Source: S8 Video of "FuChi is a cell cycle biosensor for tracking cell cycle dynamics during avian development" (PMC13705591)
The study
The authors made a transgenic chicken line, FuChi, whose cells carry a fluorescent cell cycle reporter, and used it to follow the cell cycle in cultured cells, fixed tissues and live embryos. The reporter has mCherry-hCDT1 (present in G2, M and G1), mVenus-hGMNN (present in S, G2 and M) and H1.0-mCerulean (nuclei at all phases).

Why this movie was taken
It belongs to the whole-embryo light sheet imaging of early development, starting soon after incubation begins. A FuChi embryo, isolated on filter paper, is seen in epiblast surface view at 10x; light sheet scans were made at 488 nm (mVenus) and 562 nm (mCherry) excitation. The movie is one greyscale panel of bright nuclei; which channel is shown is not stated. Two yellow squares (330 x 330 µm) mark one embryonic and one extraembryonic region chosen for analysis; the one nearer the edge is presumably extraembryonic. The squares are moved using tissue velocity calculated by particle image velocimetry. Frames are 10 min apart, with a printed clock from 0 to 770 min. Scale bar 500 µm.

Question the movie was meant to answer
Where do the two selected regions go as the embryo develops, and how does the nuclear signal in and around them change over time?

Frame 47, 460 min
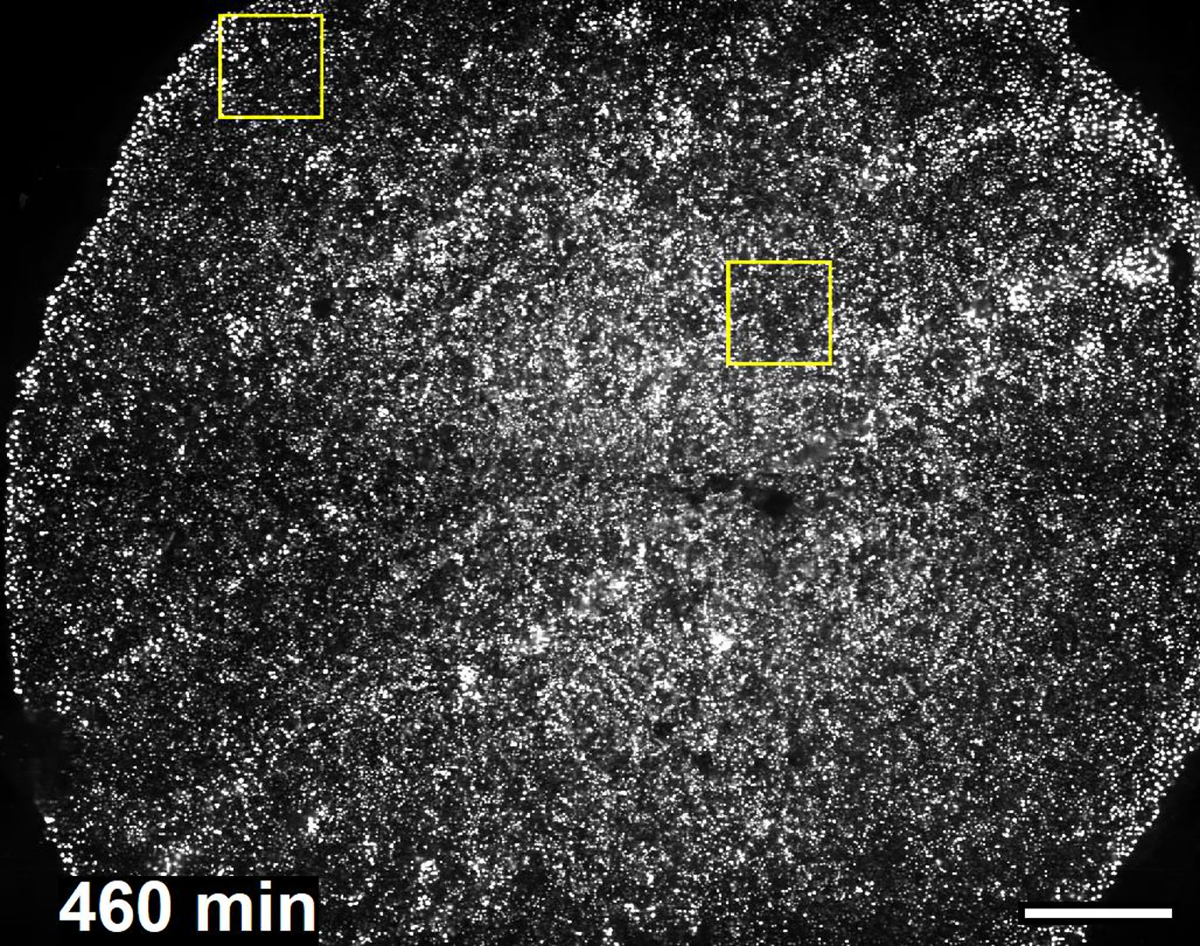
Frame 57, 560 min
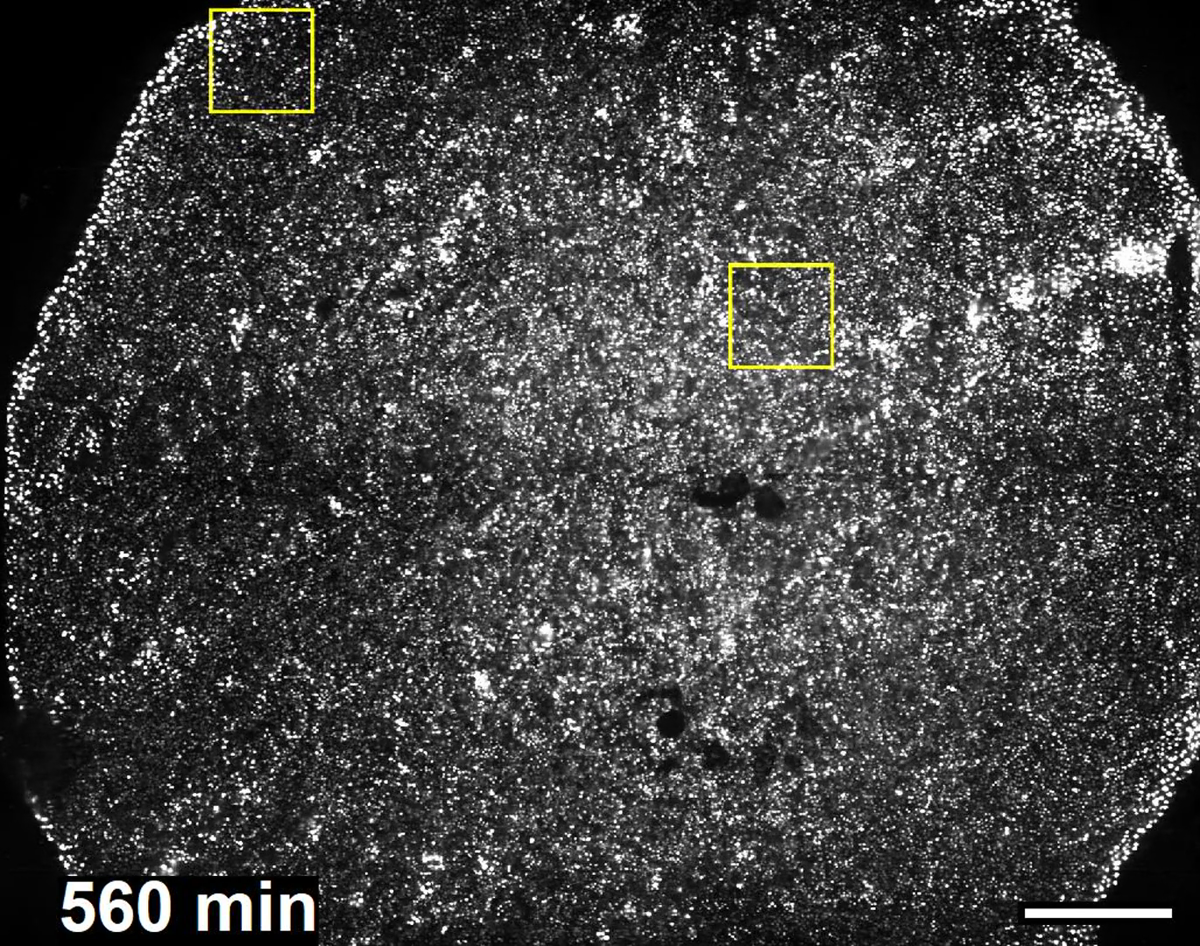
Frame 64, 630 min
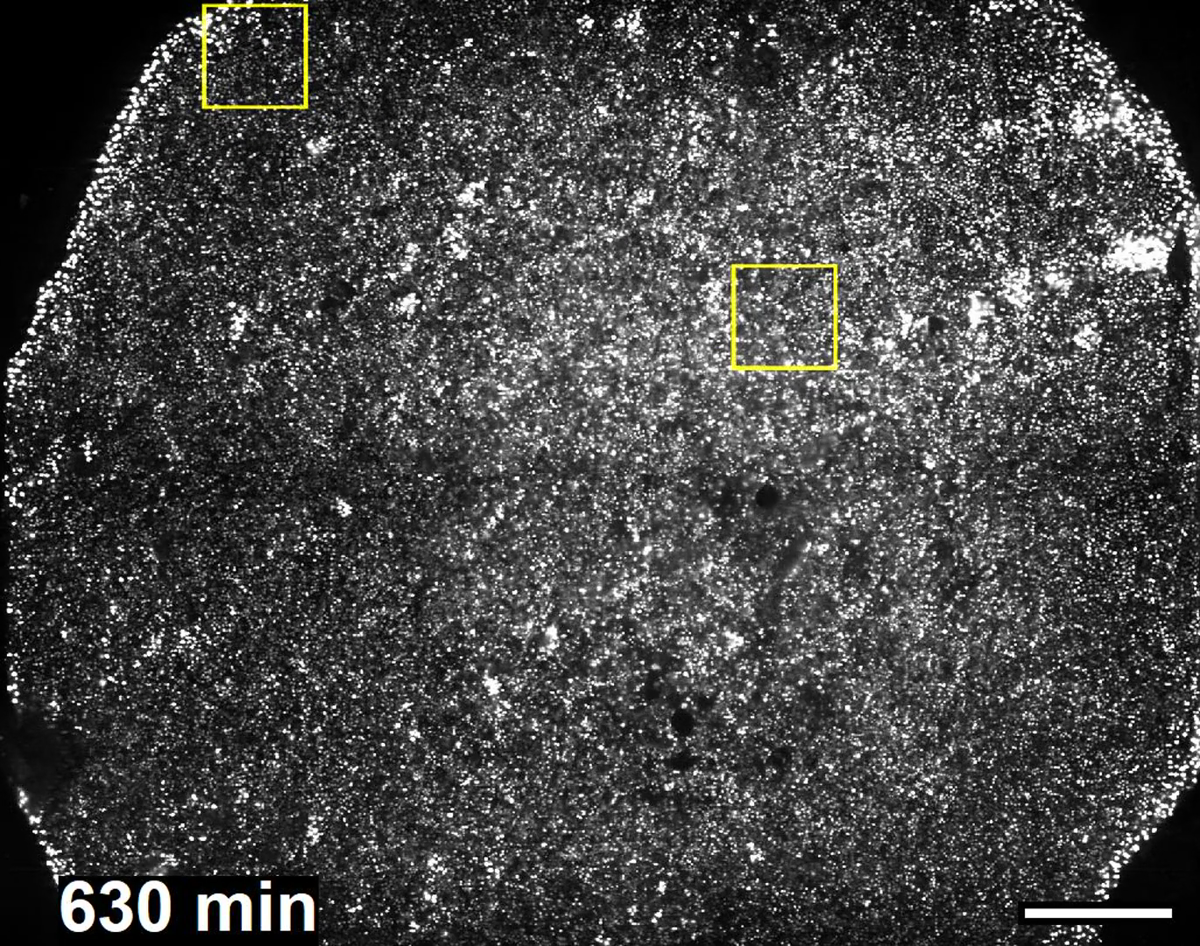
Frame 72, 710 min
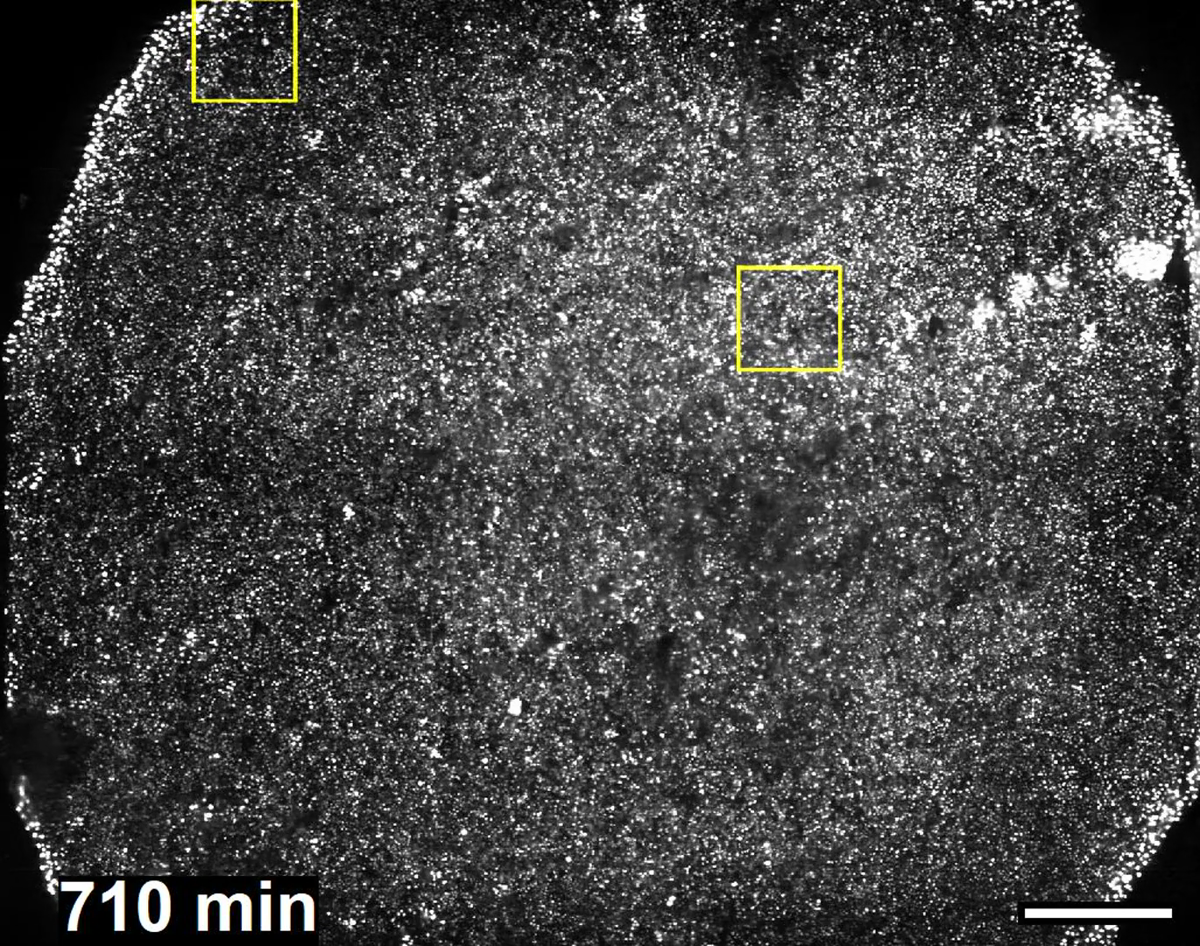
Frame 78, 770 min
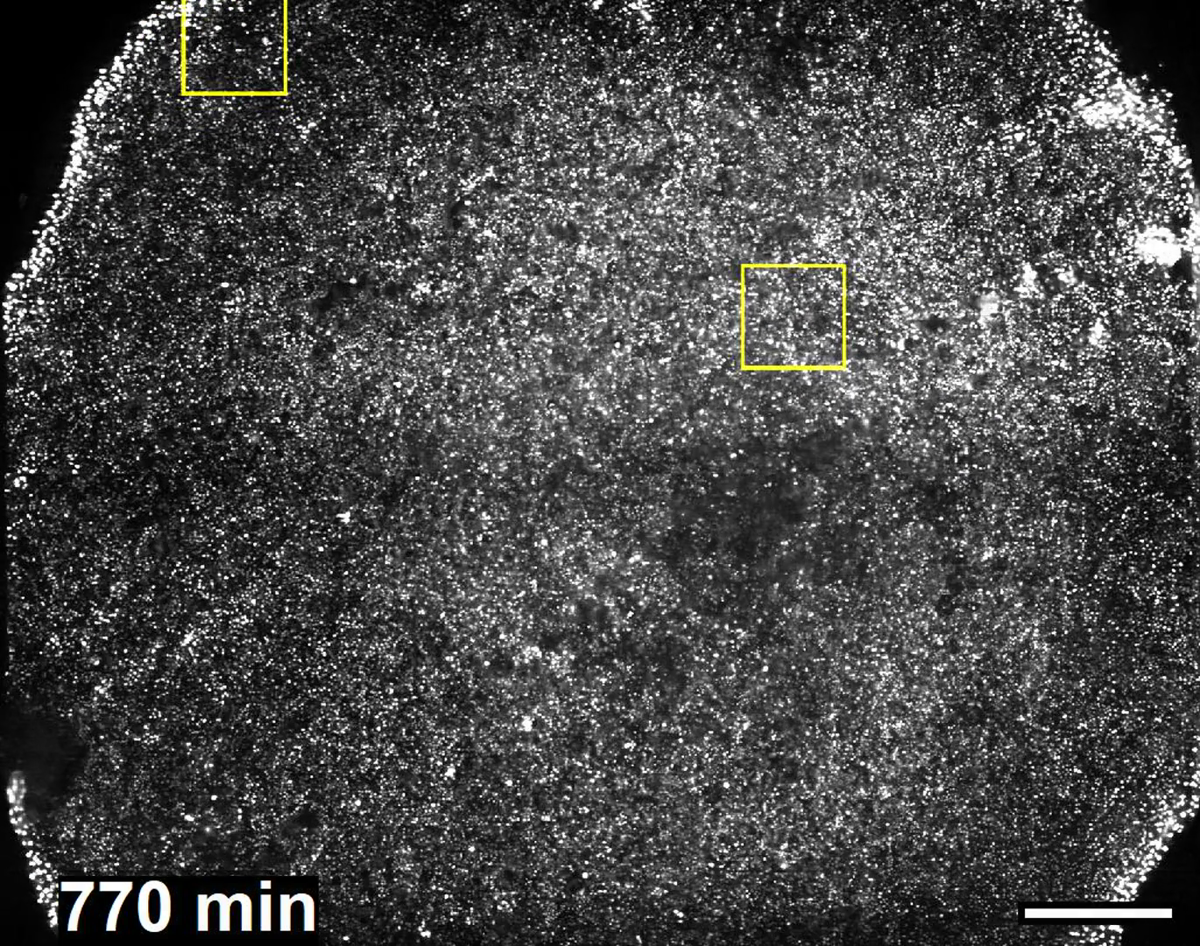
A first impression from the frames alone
A transient episode of scattered bright nuclear clusters that largely disperses as the vortices strengthen. The frames show nuclei intermixed fairly evenly early on. Small multi-nucleus bright clusters are scattered over the sheet from about 370-390 min, are prominent at about 480-660 min, and are mostly gone by 740-770 min, apart from the gap-line clusters and one bright body. Most do not sit on an obvious gap, so wound closure alone does not explain them. Established: in chick embryos before the streak, hypoblast islands form below the epiblast and merge. Inference: the clusters could be such islands or ingressing groups seen through the epiblast, sister cells sharing a cycle phase, or dying groups. Their rise near the time when the study's close-ups show many mCherry-only nuclei, and their loss after mVenus-only nuclei recover, would fit local phase sharing later broken up by division and cell mixing.

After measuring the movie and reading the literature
Bright cell clumps appear, then mostly fade
In one very young chick embryo filmed from above, dozens of small bright clumps of cells, most of them away from the centre, appear over several hours and then mostly fade; whether the cells gather below the surface sheet or simply brighten in place is not settled.

What cannot be decided comes first. The depth of the clumps needs the z-stacks, and their cell cycle phase needs the two channels of S8; neither is available. The measurable predictions of gathering, inward motion and depletion of the surrounding ring, were not found. The episode is therefore confirmed, and its cause is open.

In this one embryo the blastoderm begins as an even carpet of nuclei. Blobs at clump scale number 0-2 per frame to 210 min, 19 at 300 min, 63 at 500 min and 17 at the end. A threshold-free index rises and falls in step while saturation is flat. Neighbour brightness similarity peaks at 490-560 min but is present from the start and does not fall all the way back. Of 66 tracks lasting at least 80 min, 8 reach the end, and 57 start outside the central quarter of the frame. The late loss is partly lost contrast, because the background brightens.

In five displayed clumps, loose patches of large bright nuclei look as if they draw together. The numbers support this poorly: bright nuclei in the core go from 3.4 to 3.9, those within about 100 um from 16.5 to 15.5, and the ring keeps its brightness while the core gains 30%. Touching nuclei are undercounted, so this is not decisive. Dim nuclei spread and bright ones do not, which would fit two layers, but control spots show a weaker form of the same difference, and the clumps travel with the sheet. The projections include 30 slices, and sections of an older embryo show bright groups under the epiblast. I infer sub-surface groups at about 40%, with local brightening by shared phase at 30% and folding or thickening at 20%.

Phase sharing among neighbours is real in both close-ups, but it is strong before the clumps and after most have faded. In the only other epiblast-view embryo the repeat is weak: 46 magenta blobs mid-movie, but 66 at the sparse start and no compact bodies.

The passages read in the paper report partial synchrony and deep G1 cells, not these clumps; Fig 7 could not be viewed. Hypoblast islands and scattered ingression are known; what remains is the timing in one embryo. Separately, image matching puts S9 in the edge square and S10 in the centre at 6 of 6 time points, opposite to their titles if the edge is extraembryonic.

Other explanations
1. Brightening of neighbours that share cell cycle phase, in the epiblast or below (30%). For: the core brightens without depleting its ring, and neighbours share phase above shuffle, 0.69 against 0.47 in both close-ups at 240 min, z 16-20, from z 3.6 at 0 min. Against: sharing is already strong at 160 min and still z 12-16 at 720 min, so it does not follow the episode. Not run: phase sharing inside individual S8 clumps, impossible in grey; ring detection is approximate and shuffling does not remove regional gradients. 2. Folding, local thickening or small gaps in the sheet (20%). For: clumps move with the sheet; dark pits lie beside several at 600-770 min (not counted). Against: no dark pit is evident before the five clumps displayed in a check. 3. Dying groups (5%). For: one compact ball in S9 lasts from 90 to 790 min. Against: displayed clumps are made of resolvable round nuclei. No death marker. 4. Focus, haze or stitching (5%). For: sharpness falls 0.50 to 0.29 and background rises. Against: those changes run one way, while clump number rises and falls.

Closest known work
Nearest, PMC7058932 (opened in passages): hypoblast starts as islands below the area pellucida epiblast at EGK X and has fused into a sheet by XIII. Same: small transient cell groups before the streak. Differs: known islands are present at laying and lie in the area pellucida; here clumps appear 5 h into imaging and 57 of 66 lie off-centre, with depth unknown. PMC4029171 (opened in passages): scattered ingression of individual cells throughout the epiblast from stages X-XII. Same: cells leave the sheet away from the streak. Differs: single events, not clumps. PMC11785533 and PMC9270967 (area opaca; not opened, seen). Left as new: only the timed appearance and fading of clumps in one embryo.

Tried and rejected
Slip against the sheet as proof of depth: none beyond control. Inward motion of bright nuclei: none measured. Ring depletion: absent, so my first claim that cells rearrange without brightening is withdrawn. Phase sharing as sole cause: timing does not match. Display saturation: flat. The S9 ball as a typical clump: dropped, it lasts throughout and lies in the edge square. Failed runs: a check gave no output, a check crashed; both replaced by a check.

